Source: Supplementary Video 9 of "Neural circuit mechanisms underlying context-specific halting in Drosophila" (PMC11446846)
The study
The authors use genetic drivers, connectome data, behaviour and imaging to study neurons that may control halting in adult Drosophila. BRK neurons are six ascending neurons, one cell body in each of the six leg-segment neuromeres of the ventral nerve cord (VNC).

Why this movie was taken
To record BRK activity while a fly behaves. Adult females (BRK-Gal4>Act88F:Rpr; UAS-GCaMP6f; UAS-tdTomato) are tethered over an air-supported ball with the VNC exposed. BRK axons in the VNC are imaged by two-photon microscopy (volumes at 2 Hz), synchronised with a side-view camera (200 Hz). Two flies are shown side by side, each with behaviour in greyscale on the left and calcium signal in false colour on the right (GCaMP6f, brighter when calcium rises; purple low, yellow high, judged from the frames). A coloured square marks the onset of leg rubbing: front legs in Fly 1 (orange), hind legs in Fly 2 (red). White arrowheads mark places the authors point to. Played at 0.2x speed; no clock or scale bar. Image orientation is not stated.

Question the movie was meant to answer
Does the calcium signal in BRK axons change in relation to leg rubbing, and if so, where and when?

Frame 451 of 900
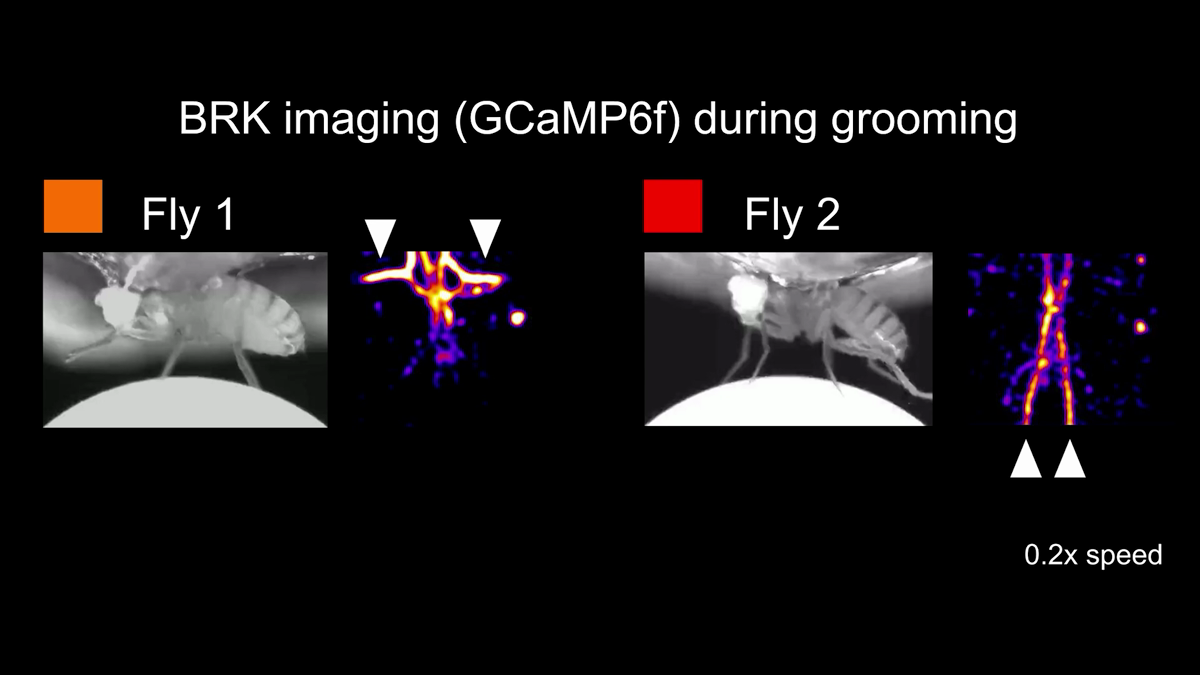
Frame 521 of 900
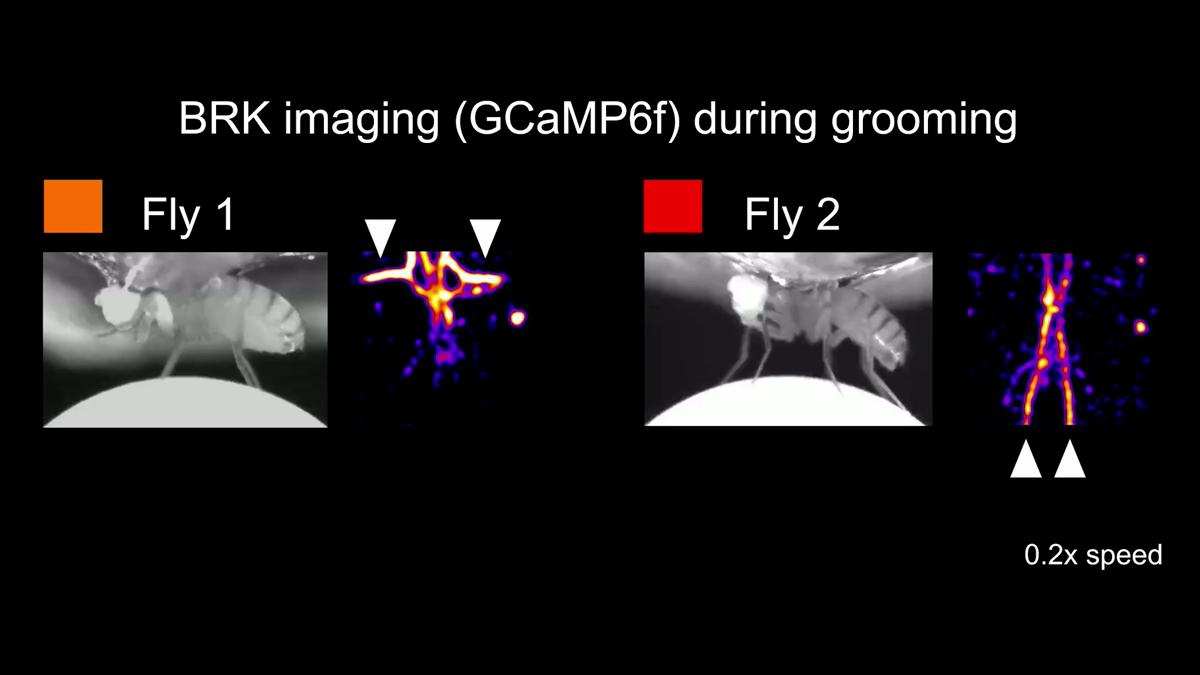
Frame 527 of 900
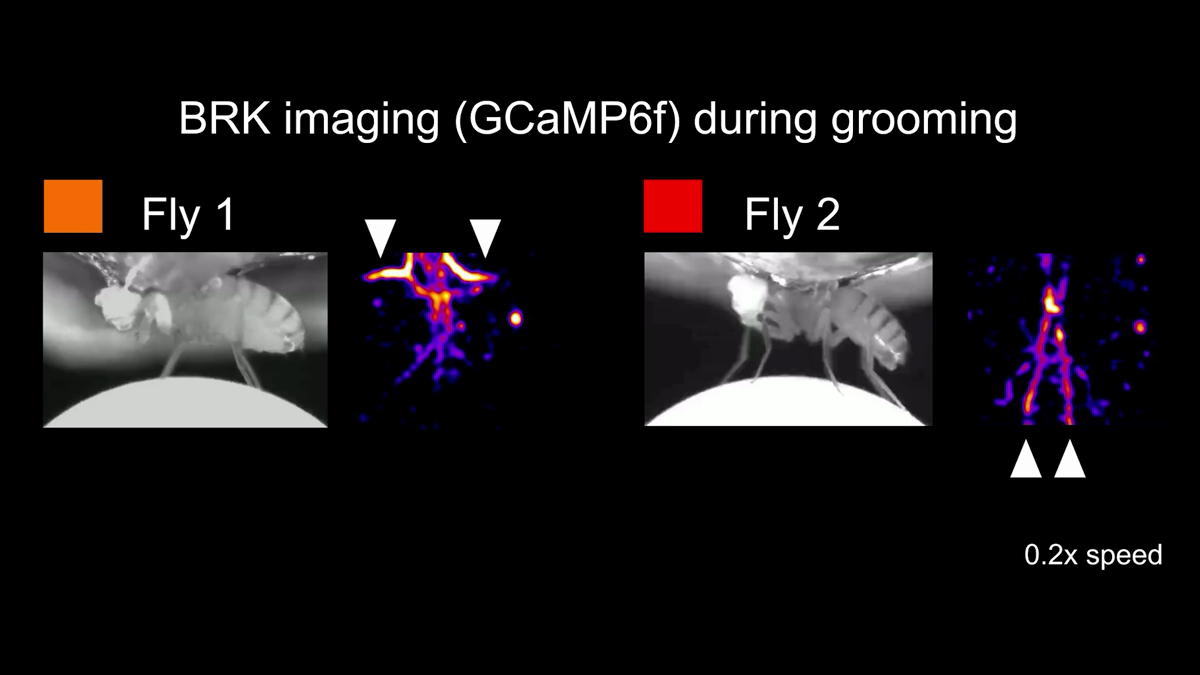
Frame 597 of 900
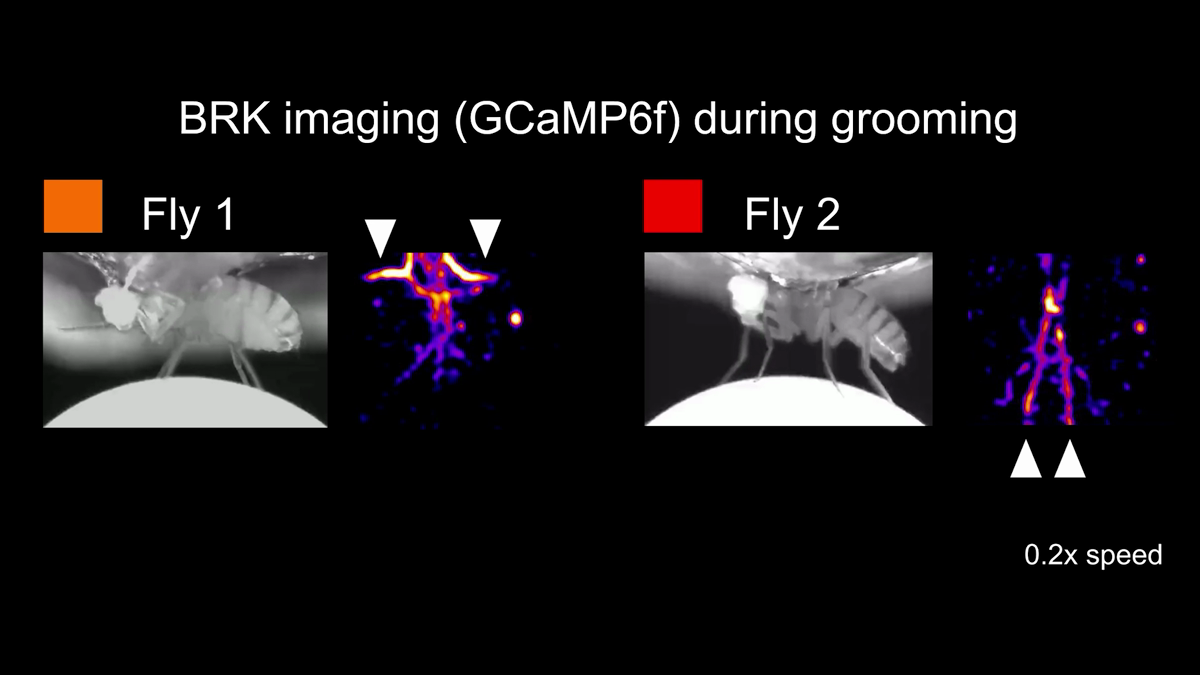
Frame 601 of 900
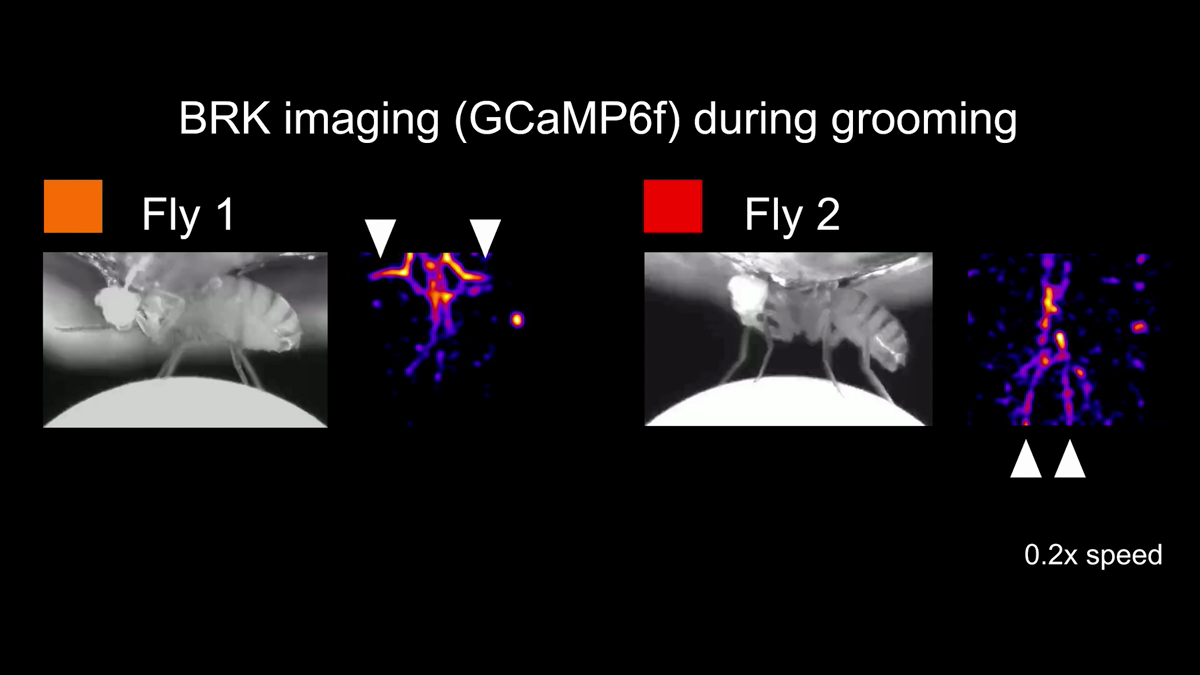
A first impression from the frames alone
The stronger side switches between the two front-leg BRK branches within one grooming bout. Seen: both branches are near the top of the display at frame 451. At 527 one branch stays hot for most of its length while its partner loses signal toward its outer end. At 677 and 751 the lead has reversed: the branch that led at 527 is dim and its partner is hotter. At 827 the two are more even. The notes recorded inequality but not that the lead swapped sides. Inference: a fixed tilt or uneven expression would favour one side throughout, so the left and right BRK cells may be driven separately, perhaps by which front leg is reaching, sweeping or bearing load. A slow roll of the tissue, or beating between fast leg cycles and 2 Hz sampling, could also produce a swap.

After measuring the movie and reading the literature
No side swap, only a brief one-sided lead
In the one grooming bout shown, the two front-leg halting neurons do not trade places as reported; they brighten together, one stays brighter than its partner for about one second late in the bout, and then they match again.

Three tests that separate drive would need cannot be run: no tdTomato accompanies this bout, one side camera cannot compare the two front legs, and only one front-leg bout is shown.

BRK neurons act as a brake that steadies the standing legs while a fly grooms. The first reader reported that the stronger of the two front-leg BRK branches switched sides within one bout.

The panel updates about every 0.5 s of real time, so the window holds six independent volumes. I converted colour to palette position and compared three stretches per side. At 451 both branches are saturated. At 527 the right branch loses its outer end. At 677 and 751 the left leads in all three stretches (log2 0.64 to 1.17). At 827 they nearly match. The dim branch at 677 is the one that faded at 527. A clear left lead is present in 2 of 6 volumes and a clear right lead in 0 of 6, so the central claim is wrong. Small right leads at 377 and 827 depend on the measure.

What remains is a late imbalance of about one second in one bout of one fly. Fly 2's axons show how far noise goes: single stretches of similar brightness deviate by up to 0.86, as large as some of Fly 1's, but none of three pairs deviates beyond 0.8 on the same side in two consecutive volumes (0 of 11 each). Opposite changes from 601 to 677, a bright right-hand spot and an undimmed lower right field argue against bleaching or a general loss of that side. A small blob beside the right branch dims with it, so a local depth change stays open. A real calcium difference is my preferred reading at about 45%. Separate drive and any link to a leg are untested.

The paper plots the two front axons separately (Fig. 6e); they peak together at grooming events, and their averages nearly overlap over 56 events (Fig. 6g), so no consistent asymmetry is expected. It does report one-sided mid-leg recruitment (Fig. 6f), and draws leg inputs to individual cells. Activating only left or only right BRK halts flies without turning (Extended Data Fig. 2f,g), so a brief imbalance may not matter for halting. The nearest published case is another front-segment ascending pair 'sometimes asynchronously active' in eye grooming (PMC10076225). All that is left as new is one transient inequality in the BRK pair. The deciding test is the tdTomato ratio of axons 1 and 2 in this and the other 55 front-leg rubs.

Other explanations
1. Local roll or depth change, about 25%. For: GCaMP only, nearby right blob dims too. Against: volumes were imaged; right spot and lower right field do not dim. The tdTomato rub-correlation map of Fig. 6d shows no branch pattern, but is a session average and cannot clear this bout.
2. Display and sampling noise, about 20%. For: Fly 2 hind pair SD 0.43 log2, -1.05 in a dim volume, +0.69 at 677; 1 of 10 volumes at level 85 or more deviates by over 0.8 in one hind ROI. Against: 0 of 11 consecutive runs in each of three Fly 2 ROI pairs. That null is small and from another fly and other axons.
3. Fixed tilt or uneven expression alone, under 5%: sides are even at 601 and 827.
4. A true swap as claimed, under 5%: 0 of 6 volumes has a clear R lead.
5. Aliasing of 5-7 Hz leg cycles against 2 Hz volumes: not tested, cannot be excluded.

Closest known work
Nearest: PMC10076225 (opened): eye-groom ascending neurons (SS25469), a front-segment pair, 'sometimes asynchronously active only during eye grooming'. Same: a front-leg ascending pair unequal in grooming. Differs: a different named line; whether it overlaps BRK was not checked. Left as new: only this one late imbalance in the BRK pair.
PMC11446846 (source, opened): same cells and movie, separate traces, one-sided mid-leg BRK; no within-bout front imbalance described.
PMC6197219 (opened): dMAN r=0.96, MDN r=0.93, DNa01/A1 r=0.53 with side tied to turning. Same method and comparison; other cells, not grooming laterality.
PMC8694699 (opened): front legs in phase in head sweeps, out of phase in rubs; the passages read concern behaviour, not calcium.

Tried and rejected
Swap between 527 and 677: rejected, L leads in both. Held frames: frames within a block are not independent. Lateral drift: at most 0.2 px. Saturation removes any ranking at 451 and blunts 527. ROI jitter: 677 and 751 survive, 527 and 601 hardly do. My earlier comparison with Fly 2's 'brighter' volumes (left >=110) was too kind: its 677 volume (left 108, +0.69) falls just outside that cut. It is replaced by the fuller test of a check. Leg kinematics: motion energy per window and legs viewed; head sweeps with a raised near leg occur before and during the imbalance, and one camera cannot give left-right differences. Image side to body side is unstated; the BDN2 movie labels image left 'Right'.

